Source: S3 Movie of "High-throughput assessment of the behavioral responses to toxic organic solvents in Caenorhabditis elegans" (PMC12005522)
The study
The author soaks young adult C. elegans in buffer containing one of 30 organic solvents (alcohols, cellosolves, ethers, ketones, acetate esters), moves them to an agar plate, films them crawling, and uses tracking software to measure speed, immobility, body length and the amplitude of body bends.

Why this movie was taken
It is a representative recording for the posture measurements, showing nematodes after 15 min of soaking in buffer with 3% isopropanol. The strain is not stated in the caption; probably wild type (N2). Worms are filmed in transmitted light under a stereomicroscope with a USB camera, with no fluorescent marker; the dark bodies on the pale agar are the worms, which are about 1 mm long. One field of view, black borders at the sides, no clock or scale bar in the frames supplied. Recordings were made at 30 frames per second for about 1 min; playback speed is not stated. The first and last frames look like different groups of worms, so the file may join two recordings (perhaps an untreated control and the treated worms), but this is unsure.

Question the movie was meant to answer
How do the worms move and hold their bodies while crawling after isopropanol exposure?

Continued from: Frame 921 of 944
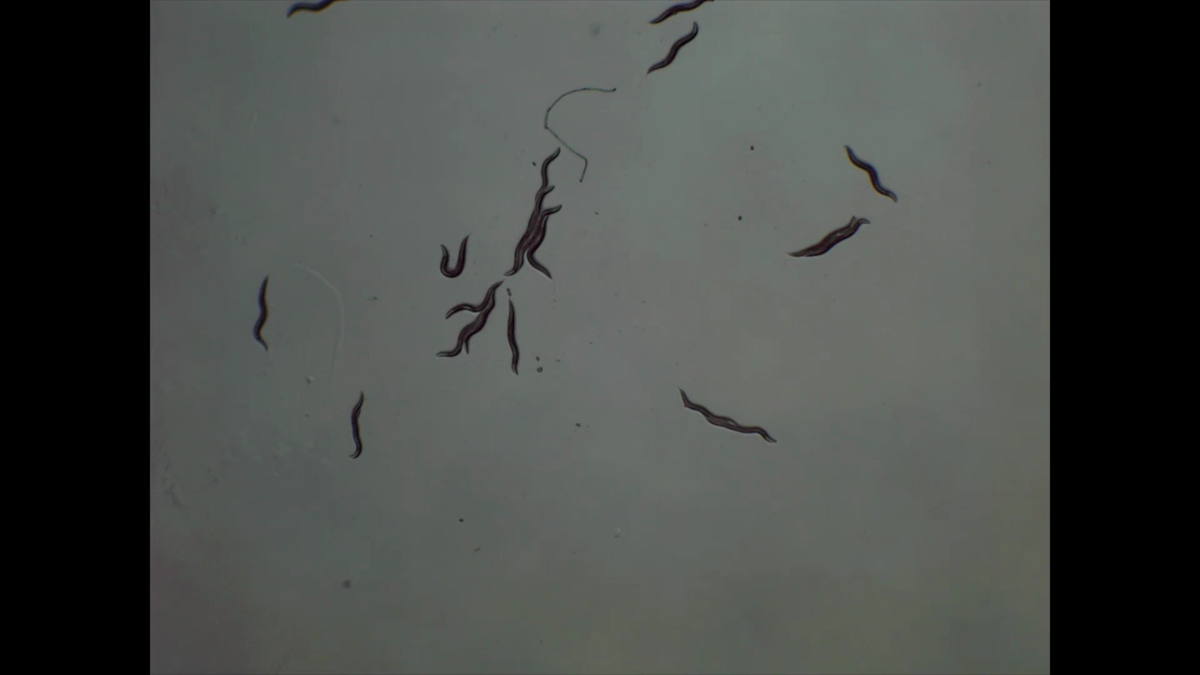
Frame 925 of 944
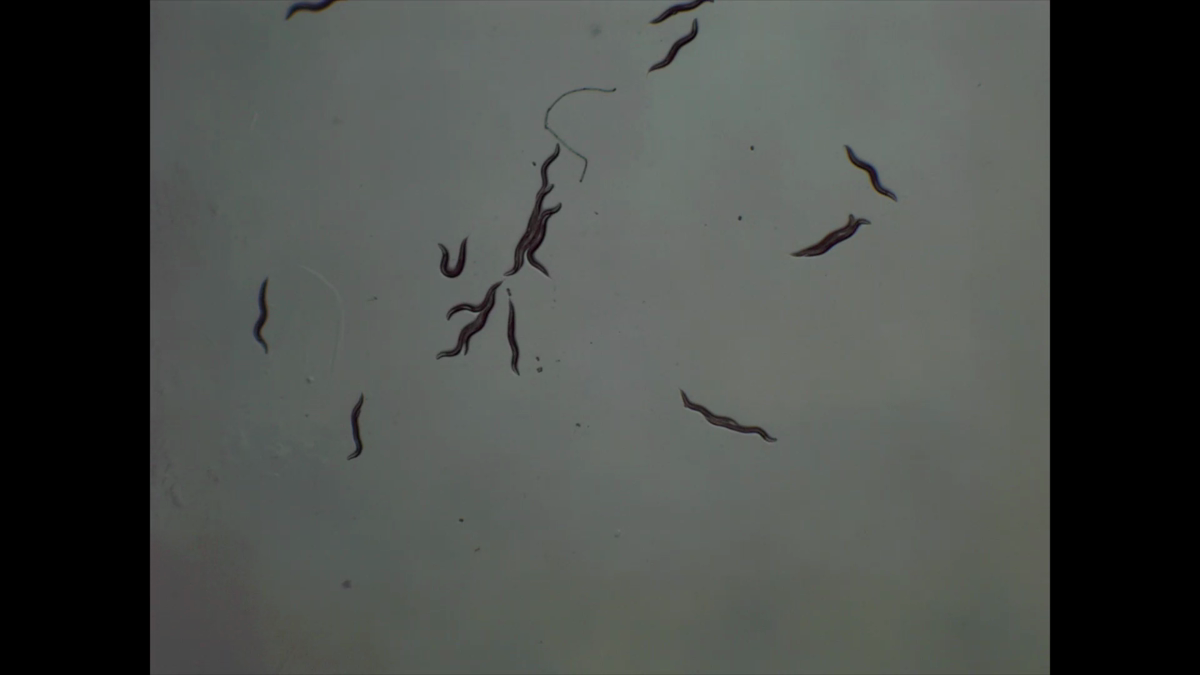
The treated worms' motor circuits still drive small, separate movements over these four frames (about 0.13 s if playback is real time). The far left worm and the one at the upper left edge advance by roughly 3–4% of body length, where a typical control would cover about 3%. A difference that small is within measurement error, so it neither confirms nor weakens partial depression.

The lower left worm shows the clearest local change: its lower end swings into a sharper hook while its upper end draws slightly toward it. One-sided muscle contraction is therefore active at that end, and the worm may be resuming travel, but the shift is too small to call sustained crawling.

The turning worm keeps its U shape, so completion of the reorientation turn remains unshown. In the right-hand pair, one worm draws its rear end inward as its other end pushes outward, supporting muscle-driven sliding between partners. The upper bundle's top member also edges outward.

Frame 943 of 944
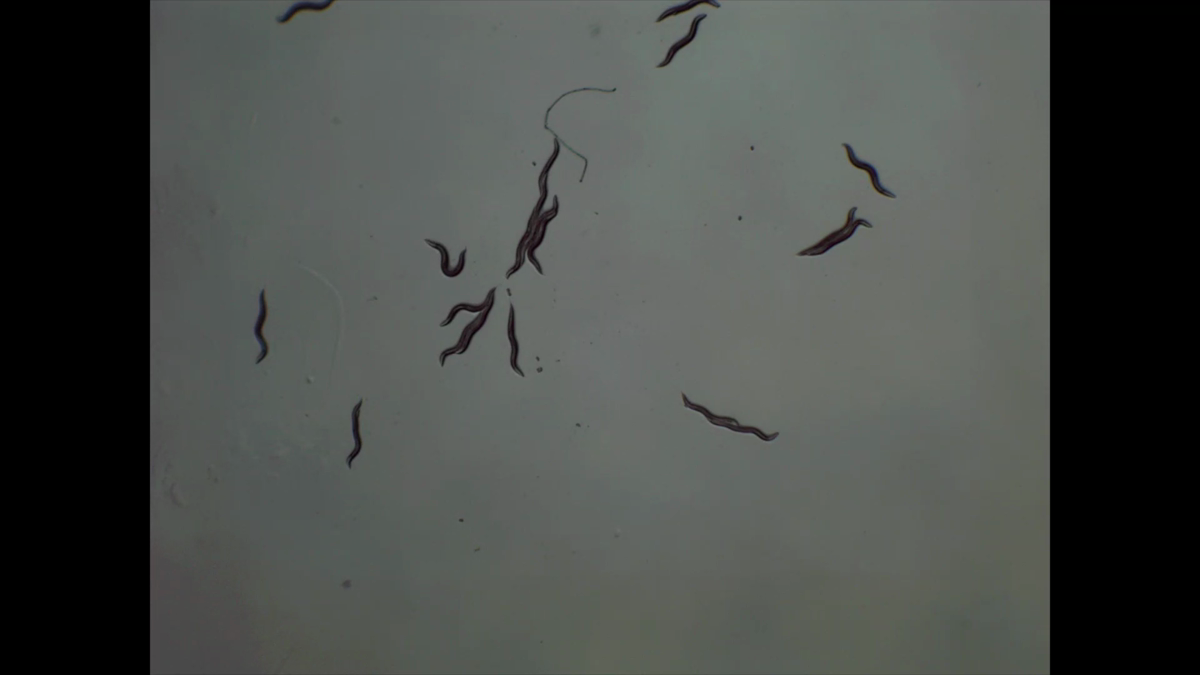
The treated worms' circuit can finish steering and restart travel by the end of the recording. The turning worm draws its trailing arm toward the bend by about 0.15 body length, while its leading arm extends outward and curves the opposite way. The deep bend stays nearly fixed on the agar as the body slides through, so head bending is probably alternating again as the animal leaves its turn, though the exit is incomplete.

The lower left worm opens its hook into a shallow bend and travels about 0.1 body length toward that end. Its long stop now looks more like a pause than lasting motor failure. The upper right worm that reversed drifts a little farther back and has not resumed forward travel.

Free worms range from barely moving to about 0.15 body length, where a typical control would have covered about 0.18. The two bundles also edge apart. Together this supports shallower, less effective and variable crawling after isopropanol rather than paralysis. Whether synapses, channels or muscle are responsible, and whether the worms are recovering, remains untested here.

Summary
*C. elegans* crawls by passing alternating dorsal and ventral muscle bends along its body; the agar surface resists sideways slip and turns the wave into travel. In the first recording (titled "Control", frames 91–399; to 13 s if playback is real time), worms held deep S- and W-shapes, made a bend cycle about every 55 frames and advanced about 0.45 body length per cycle. One tightly bent control crept very slowly, and another reversed (about 355–399). Titles at frames 405–431 announced the exposed group.

From frame 491 (16 s), treated worms made bends about 40% shallower but still crawled, at roughly 60–75% of the typical control pace. Their cycle time was hardly changed (about 55–60 frames); each cycle gained less ground. Two reversed (about 659–681 and after 887), and one stopped as an egg-like body appeared at its mid-body (683). Others bundled side by side, then partly separated by 909 (30 s). One worm backed up, folded into a deep turn and was leaving it by 943 (31 s). The circuit was therefore probably depressed in output but kept its rhythm, propulsion and steering.

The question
The movie answers it largely. After isopropanol, worms hold shallower, straighter postures (ends about 96% of centreline length apart, against 87% in controls, with no overlap among steadily crawling animals) and crawl somewhat more slowly and unevenly, but are not paralysed. Frames 91 and 399 against 535 and 799 show the posture difference; 491–617 show bends passing along the body, and 885–943 that strong bending remains possible. Centreline length is about 4% greater in treated worms, which is not a clear difference and lies within the control range of the paper's other movies. The posture effect is well beyond the controls in those movies (S4, S5) and opposite to the deeper bends after 2-butanone or tetrahydrofuran; the speed effect is small beside differences between control plates. Only about a dozen animals per group can be followed, on one plate each, playback speed is unstated, and crowding differs, so the solvent's share of the slowing cannot be isolated.

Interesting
1. Rhythm was spared while travel per cycle fell (0.45 to about 0.3 body length; 0.33 in the steadier crawlers). Treated bends slid backward on the agar more, about a quarter of the wave against an eighth in controls, so slowing may come from shallow bends losing grip rather than from a slower oscillator. Confidence is moderate, from few worms. Track curvature to separate frequency, wavelength, amplitude and slip across doses, and test *slo-1* mutants.

2. One treated worm backed up and made a deep turn (about 865–943), and two others reversed, despite shallow crawling around them. Command and turning drive may resist isopropanol better than the drive that sets crawling amplitude, or these animals were recovering. Confidence is high for the events, low for the cause. Score turns, reversals and amplitude over recovery time, with calcium imaging of head motor neurons and muscle.

3. Treated worms formed lasting bundles (491–909), but controls in the S5 movie also start bundled, so this is not clearly a solvent effect. Residual fluid, density and weaker thrust could each contribute. Confidence is low. Compare buffer-soaked controls at matched density and drying time.

